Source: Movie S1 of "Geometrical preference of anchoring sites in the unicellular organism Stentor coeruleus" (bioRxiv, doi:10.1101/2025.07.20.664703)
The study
The authors put single cells of S. coeruleus, a unicellular ciliate that alternates between free swimming and attaching to a surface by a holdfast at its posterior end, into shallow agarose chambers of different shapes. They ask whether and how the shape of the surroundings affects the cell's behaviour.

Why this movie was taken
It is an example recording for the chamber experiments. One untreated, unstained cell from a culture started with river-collected cells is seen from above in brightfield under dim red light, used to avoid responses to light. There are no fluorescent markers; the cell is the dark body. The drawn black line marks the chamber boundary. The layout appears to be the round chamber with rod-like protrusions forming corners of 30° to 150° with the outer wall, though the legend does not name it. Single panel. The methods give 4 frames per second; playback is 5× real speed, with no clock. Scale bar 1 mm.

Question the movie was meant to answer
How do the cell's movement, body shape and position relative to the chamber boundary change over time, if at all, and does it attach anywhere?

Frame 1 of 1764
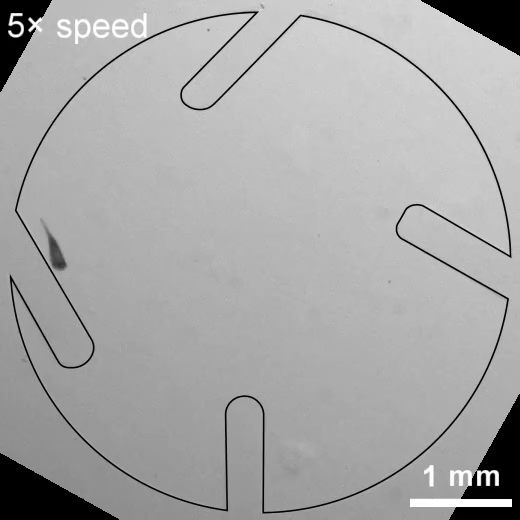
The system is one Stentor coeruleus cell, a giant ciliate that works as a complete animal-like body. Its broad anterior end carries the membranellar band, a spiral of fused cilia around the mouth that, in attached cells, drives the feeding current. Rows of cilia along the body power swimming, with the microtubule bundles beneath them supporting elongation and contractile myonemes able to shorten the cell within milliseconds. The narrow posterior end carries the holdfast, which can anchor the cell while it stretches into a feeding trumpet. To attach, a swimmer has to slow down and bring that posterior end to a surface, and the experiment asks whether the geometry of the walls, from narrow wedges to wide corners, influences where and how it does so.

At the start the cell is relaxed rather than contracted: it is about 0.5 mm long, tapering from a dark, blunt anterior to a thin, pale tail. Its anterior lies close to the side of a rod, while its tail points back toward the wide corner but ends in open fluid, short of the drawn wall. It is therefore probably swimming anterior-first along the rod, though a single still cannot show motion, and the tail could be touching the chamber's floor or ceiling unseen from above.

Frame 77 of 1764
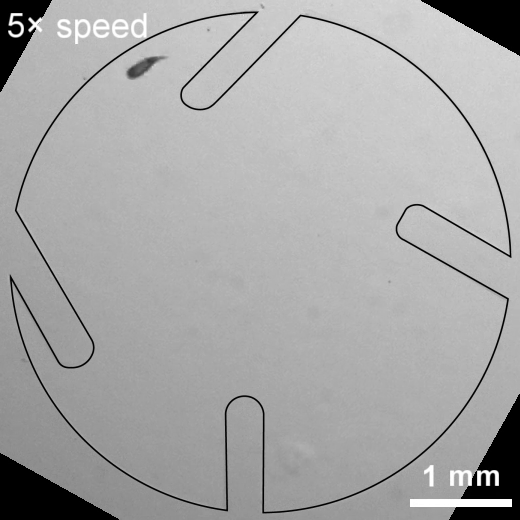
The cell is free-swimming, as the earlier note suspected: it leaves the first rod and crosses much of the chamber within about 19 s, so its tail was not anchored. In open fluid it reaches about 0.9 mm/s, blunt anterior leading and thin tail trailing, as expected if the body cilia push it forward.

The walls redirect it. It runs alongside the next rod into that rod's right-angled corner, then backs off: for about 4 s it moves tail-first at 0.1–0.2 mm/s, its tail curling while its anterior still faces the walls, before it pivots and speeds back across open fluid. Tail-first movement means the ciliary thrust has reversed. In other ciliates, anterior contact opens calcium channels that cause such a reversal, and the same probably acts here. Reaching the outer wall, the cell turns along it and noses into an acute corner. It stays there for about 3 s, its outline rounding up as it turns over almost on the spot, then heads out with its tail pointing back toward the corner.

It leaves shorter and plumper, about 0.45 mm instead of 0.55 mm, possibly because contact raised myoneme tone. Neither corner visit produced lasting attachment.

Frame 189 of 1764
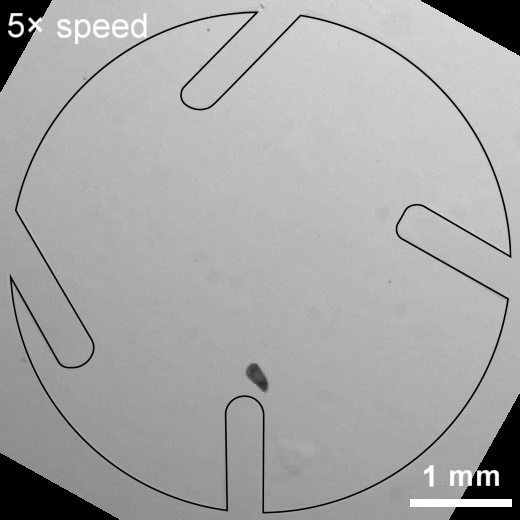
The cell keeps searching by swimming and still does not attach. In about 28 s it runs from the outer wall past the wide corner and down the flank of one rod, then loops through open fluid with repeated sharp turns. It keeps 0.7–0.9 mm/s for most of this, so the turns are steering and not slowing. It next meets the side of another rod nearly head-on, is held up for about a second, rounds that rod's tip and loops again before reaching the outer wall.

There it slides along the wall and puts its anterior into the roughly right-angled corner on the rod's far side. Only here does it linger, turning at about 0.1–0.2 mm/s for some 3 s before it leaves along the rod's flank at 0.3–0.4 mm/s, anterior leading. These visits are anterior-first, which puts the mouth end rather than the holdfast against the wall, so attachment would still require the cell to reorient its posterior.

The body has shortened from about 0.45 to 0.35 mm early in this interval and stayed stout, its trailing tail mostly drawn in. That is probably graded myoneme tone, not the all-or-none contraction that balls a Stentor up, though tilting could account for some of it. The paler patch inside may be a vacuole.

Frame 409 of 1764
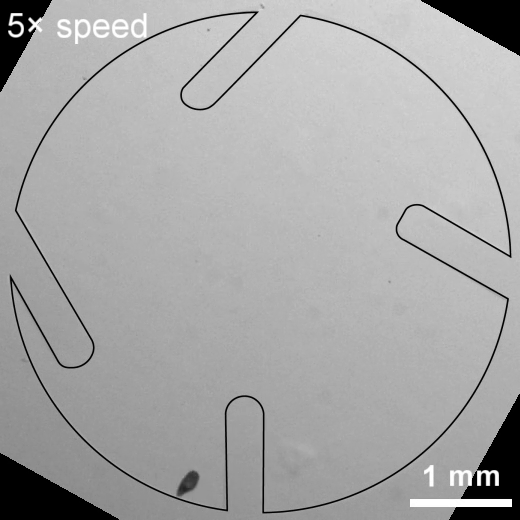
The cell changes from crossing open fluid to following the walls, and slows down, but does not yet attach. It first loops through the middle at about 0.6 mm/s, then noses into the acute corner beside one rod. There it stalls for about 5 s, rounds up as it turns over, and comes out anterior-first.

From then on it keeps within about 0.1 mm of the boundary at 0.3–0.6 mm/s: along the outer wall, past the wide corner, down the rod's flank and around its tip into the narrowest wedge. In Tetrahymena, body shape together with cilia that respond to wall contact lets cells slide along surfaces (PMC6284593). Something similar may hold this short, stout cell to the wall, and it leads a swimmer into corners without any long-range sensing of them.

It stays in the wedge for about 10 s. Its anterior points to the apex at first; it then backs out at only 0.05–0.1 mm/s, rounds up, turns and leaves anterior-first, so this visit brought the mouth end and not the holdfast to the apex. It then follows the outer wall to the rod with right-angled corners. Now the tapered posterior points to the outer wall near that corner and the anterior faces inward. This orientation would permit holdfast contact, but a cell simply turning off the wall would look the same. The body is about 0.3 mm long, with no trumpet extension.

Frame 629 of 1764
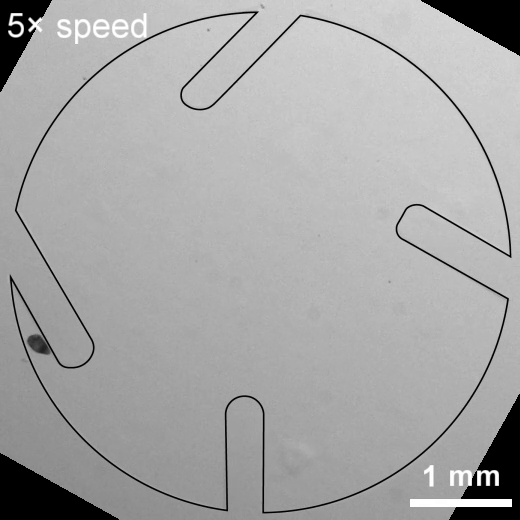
The cell has switched from ranging across the chamber to searching back and forth in one place, the narrowest wedge. It left the right-angled corner, so its posterior had not anchored there, and swam about 2 mm to the wedge in some 6 s, anterior leading. It then stays between the wedge's walls and its mouth for the remaining 49 s.

It enters anterior-first to within about 0.2 mm of the apex, stalls, and creeps outward at some 20 µm/s. After rounding up it goes deeper again, then moves out to the mouth beside the rod's tip at up to about 0.25 mm/s, returns, goes out a second time and re-enters. Near the mouth it turns end for end at least three times within about 10 s, its outline rounding up each time before the dark, tapered posterior reappears on the opposite side. In other work, Stentor likewise goes back and forth in a narrow dead end before adhering there (PMC9663998).

Such slow shuttling and turning probably gives the holdfast repeated chances to touch a wall, though the confining walls may also simply hinder escape. For the last few seconds the cell rests obliquely, broad end toward the outer wall and tapered end near the rod's flank. That end could be touching the rod, but without a stationary tail or trumpet extension, attachment is unproven.

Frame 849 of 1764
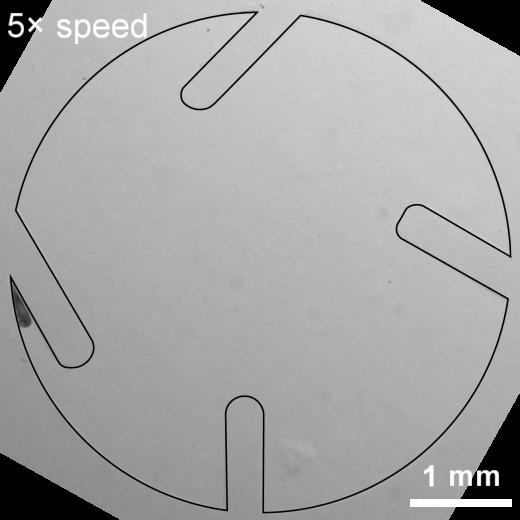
The cell turns its posterior to the apex of the narrowest wedge and has most likely begun to attach there, which fits the earlier idea that slow exploration gives the holdfast chances to touch a wall. Within about 8 s it moves roughly 0.4 mm deeper, still anterior-first. Over the next few seconds it rounds up and turns on the spot, so that its dark, tapered posterior lies toward the apex and its blunt anterior faces the open mouth.

It then probes tail-first: it twice backs toward the apex, bringing its inner end to about 0.15 mm from it, and in between edges out again. Backing of this kind has been described in Stentor before adhesion (PMC9663998).

Over the last 20 s the anterior barely shifts while the posterior draws out toward the apex, lengthening the body from about 0.35 to nearly 0.5 mm. Such elongation is associated in Stentor with sliding of cortical microtubule ribbons as the myonemes relax (PMC9663998). Over the last 10 s or so the posterior tip stops about 0.1 mm short of the apex and stays there. A still tip on a lengthening body suggests adhesion, though wedging between the walls could also hold the cell. The anterior has not flared into a feeding trumpet.

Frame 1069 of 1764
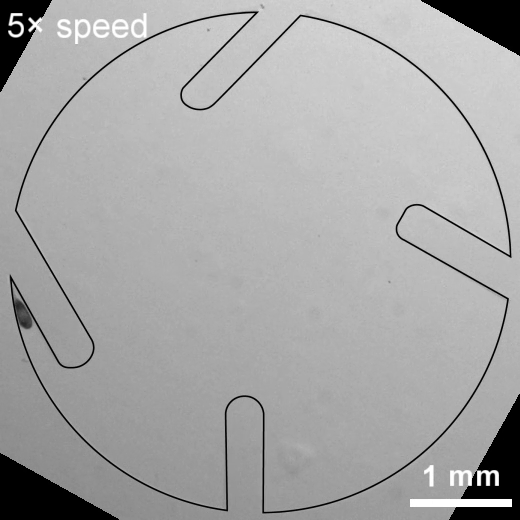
The cell gives up its extended posture but keeps its posterior at the same place, so it most likely stays attached while it shortens and starts to extend again. For about the first 18 s it holds its stretch, with one brief retreat of the anterior by some 0.04 mm, and reaches 0.5 mm.

It then shortens in two phases. The anterior draws back at about 20 µm/s for some 7 s, leaving a body of 0.37 mm, and in less than a second it loses a further 0.06 mm and becomes stout and dark. The slow phase cannot be the myonemes' millisecond contraction; it may be graded myoneme tone or the cell backing into the apex. The abrupt end fits a small myoneme contraction.

Over the next 12 s the anterior returns by about 0.13 mm, and as the dark body moves outward a thin, pale tail comes into view, still reaching to about 0.1 mm from the apex. Its tip has shifted outward by no more than about 0.05 mm. Adhesion therefore probably held, although a brief slip and renewed contact remain possible. For the final 18 s the cell lengthens slowly to about 0.45 mm. In other work, attached Stentor contract and re-extend while remaining at the same spot (PMC9663998). No feeding trumpet has formed.

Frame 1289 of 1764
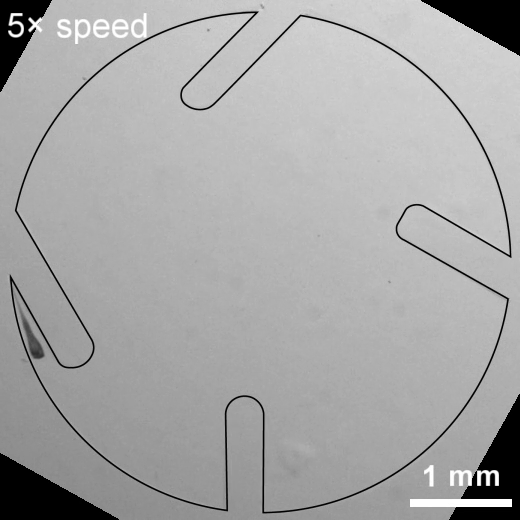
The cell, most likely anchored by its holdfast near the apex of the narrowest wedge, is stretching into its feeding posture. Over about 55 s it lengthens steadily from about 0.45 to nearly 0.8 mm: the anterior advances some 0.3 mm toward the open mouth while the posterior thins into a pale stalk whose tip stays about 0.1 mm from the apex, shifting by no more than 0.02 mm. That advance, about 5–6 µm/s, is roughly a hundredfold slower than its earlier swimming. It fits gradual extension over one to two minutes, as reported for Stentor changing from cone to trumpet, and associated with sliding of cortical microtubule ribbons, although it is still open whether sliding explains every kind of extension (PMC9663998). An unanchored cell facing open fluid would be expected to swim out whole, so passive wedging is now less likely.

The anterior has become broad and flat-ended, an early trumpet shape that would place the membranellar band in wider water, probably for feeding; no current is visible.

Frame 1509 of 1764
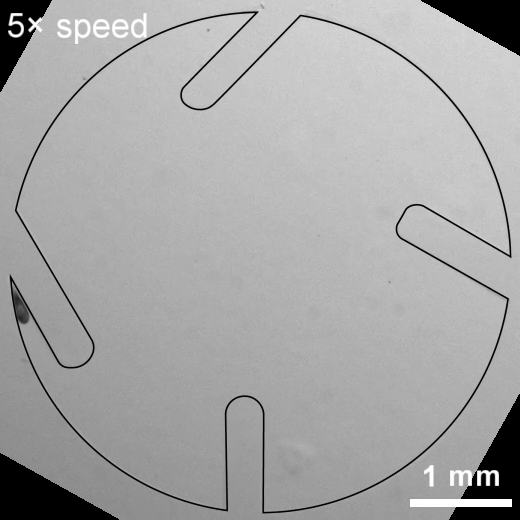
The cell keeps its holdfast near the wedge's apex but gives up its feeding posture twice. For the first 15 s it is still extending, to about 0.8 mm. Then the anterior retreats about 0.35 mm in some 5 s, at up to 0.12 mm/s, leaving the cell less than 0.5 mm long. The stalk does not stay taut: it curves and folds near its tip, while the anterior stays broad and tilts to one side. A slack stalk suggests that the body is pushed back toward its anchor, perhaps by reversed ciliary beating, or folds as it bends, and the retreat is far slower than the millisecond contraction of the myonemes.

Over the next 12 s the cell lengthens again to nearly 0.6 mm, its kinked tail not yet straight. It then shortens over about 4 s to 0.4 mm and, in less than a second, to a dark, stout 0.33 mm, a step that fits a true myoneme contraction. During the final 17 s it lengthens slightly, to about 0.4 mm.

Through both retreats the posterior tip stays within about 0.02 mm of the same site, which an unanchored cell would hardly manage, so attachment is now well supported. No trigger is visible; wall contact or spontaneous calcium signalling is possible. The slow partial recovery fits renewed microtubule-based extension, but feeding is probably interrupted.

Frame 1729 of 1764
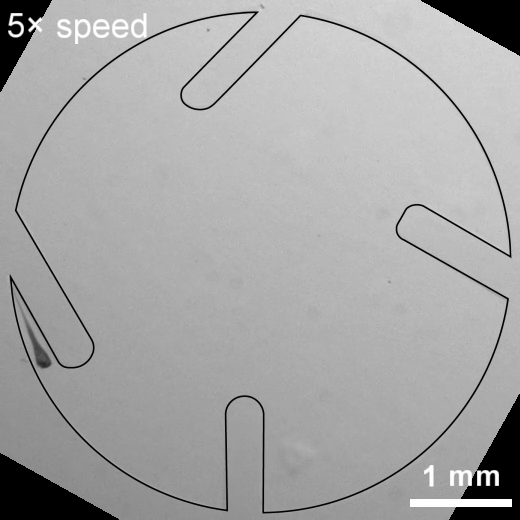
The cell has re-extended into its fullest feeding posture of the movie, most likely with its holdfast still anchored close to the wedge's apex. Over about 55 s it lengthens from about 0.4 to nearly 0.9 mm as the posterior thins into a straight, pale stalk, its earlier kink gone, whose far end stays about 0.1 mm from the apex. The anterior advances throughout: at about 8 µm/s at first, then fastest, about 15 µm/s, between 10 and 20 s, and only about 5 µm/s at the end. This slowing suggests the cell is nearing its resting extended length, as cortical microtubule sliding approaches its limit or meets rising elastic resistance.

A further extension from the same posterior site makes passive wedging or backing in unlikely, so the earlier retreats did not break adhesion. The apex offers the holdfast sheltered surfaces on both sides, while the long stalk places the mouth at the wedge's opening. There the anterior is broad and obliquely flattened, with a darker rim probably marking the membranellar band. Feeding may have resumed, but no current is visible.

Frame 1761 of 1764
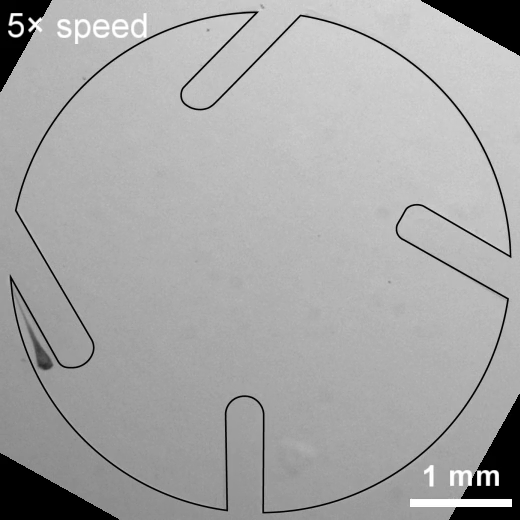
The cell holds its extended feeding posture, most likely still anchored near the apex of the narrowest wedge. In about 8 s its anterior creeps only some 0.02 mm farther outward, roughly 3 µm/s, while the pale stalk stays straight and continues to reach toward the apex. This is in line with the earlier slowing and suggests that microtubule-based extension is almost complete. The blunt anterior keeps its dark, obliquely flattened rim at the wedge's mouth without opening noticeably wider, and it shows no new retraction, so the myonemes are probably still relaxed. Feeding remains likely but unproven.

The recording thus ends with a swimmer that visited several corners without staying, then remained in the narrowest wedge for about five and a half minutes and apparently attached there. A narrow wedge may favour attachment by slowing exit and giving the holdfast repeated wall contact, but one cell cannot distinguish such a preference from chance.

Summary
*Stentor* swims with its body cilia and settles with a posterior holdfast. Once attached, it extends as myonemes relax, a process associated in other work with sliding of cortical microtubule ribbons (PMC9663998).

From 0 to about 63 s this cell mostly crossed open fluid anterior-first, at up to 0.9 mm/s, backing off or turning where its anterior met a corner. It shortened from about 0.5 to 0.3 mm, probably through graded myoneme tone. After a stall in an acute corner it followed the boundary at 0.3–0.6 mm/s from about 69 s, which led it into the narrowest wedge for about 10 s (81–92 s), anterior inward, and out again.

It re-entered the wedge at about 108 s and stayed. Until about 158 s it shuttled between apex and mouth and repeatedly turned end for end. At about 166–170 s it turned its posterior to the apex, backed in twice, and from about 201 s its tail tip stayed about 0.1 mm from the apex. It lengthened to 0.5 mm, shortened at about 229–237 s, extended to 0.8 mm by 335 s, retreated at 337–342 s, partly re-extended, shortened again at 354–359 s, and reached 0.9 mm by 440 s. The tail tip shifted by no more than about 0.05 mm throughout, so holdfast anchorage is very likely. Feeding is probable, but no current is visible.

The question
The movie answers this largely. It shows open-fluid swimming and then wall-following (frames 1–409), back-and-forth searching in the narrowest wedge (433–629), and posterior-first settling near its apex (by frame 805 to the end). Body shape changes from a tapered swimmer to a stout one, then to cycles of extension and shortening. Attachment is very likely, because between frames 1000 and 1761 the anterior moves by up to half a millimetre while the tail tip stays at one site. The holdfast itself is not resolved, so its exact contact point and the moment of adhesion remain unknown. Whether the wedge's shape caused the settling is not answered, because one cell made one lasting choice and also left this wedge once. In other work, Stentor in chambers with crescent-shaped dead ends tended to adhere there, anterior facing out (PMC9663998).

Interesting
The cell stayed on its second visit to the wedge, not its first. On the first it kept its anterior inward, backed out and left; on the second it turned end for end several times and backed its tail toward the apex. Presenting the posterior may be the decisive step, or readiness to attach may have grown. My confidence is low. Many cells could be tracked, testing whether attachment per visit depends on turning and backing or on previous contacts.

The swimmer became short, stout and slower before settling, and in this state it kept to the wall. Shortening might be a preparatory state that favours wall-following and so leads the cell into narrow corners, though handling stress or tilt could contribute. Confidence is moderate for the association, low for the cause. Wall-following could be compared between long and short states of the same cell, with side-view imaging.

The attached cell's largest retreat left its stalk slack and folded, while other shortenings ended in an abrupt contraction. There may be two ways of withdrawing: being pushed back by reversed cilia or bending, and pulling with myonemes. Both kept the site, which could protect the cell without losing its place. Confidence is moderate for retained adhesion, low to moderate for two mechanisms. High-speed imaging with flow tracers and a calcium indicator could separate them.

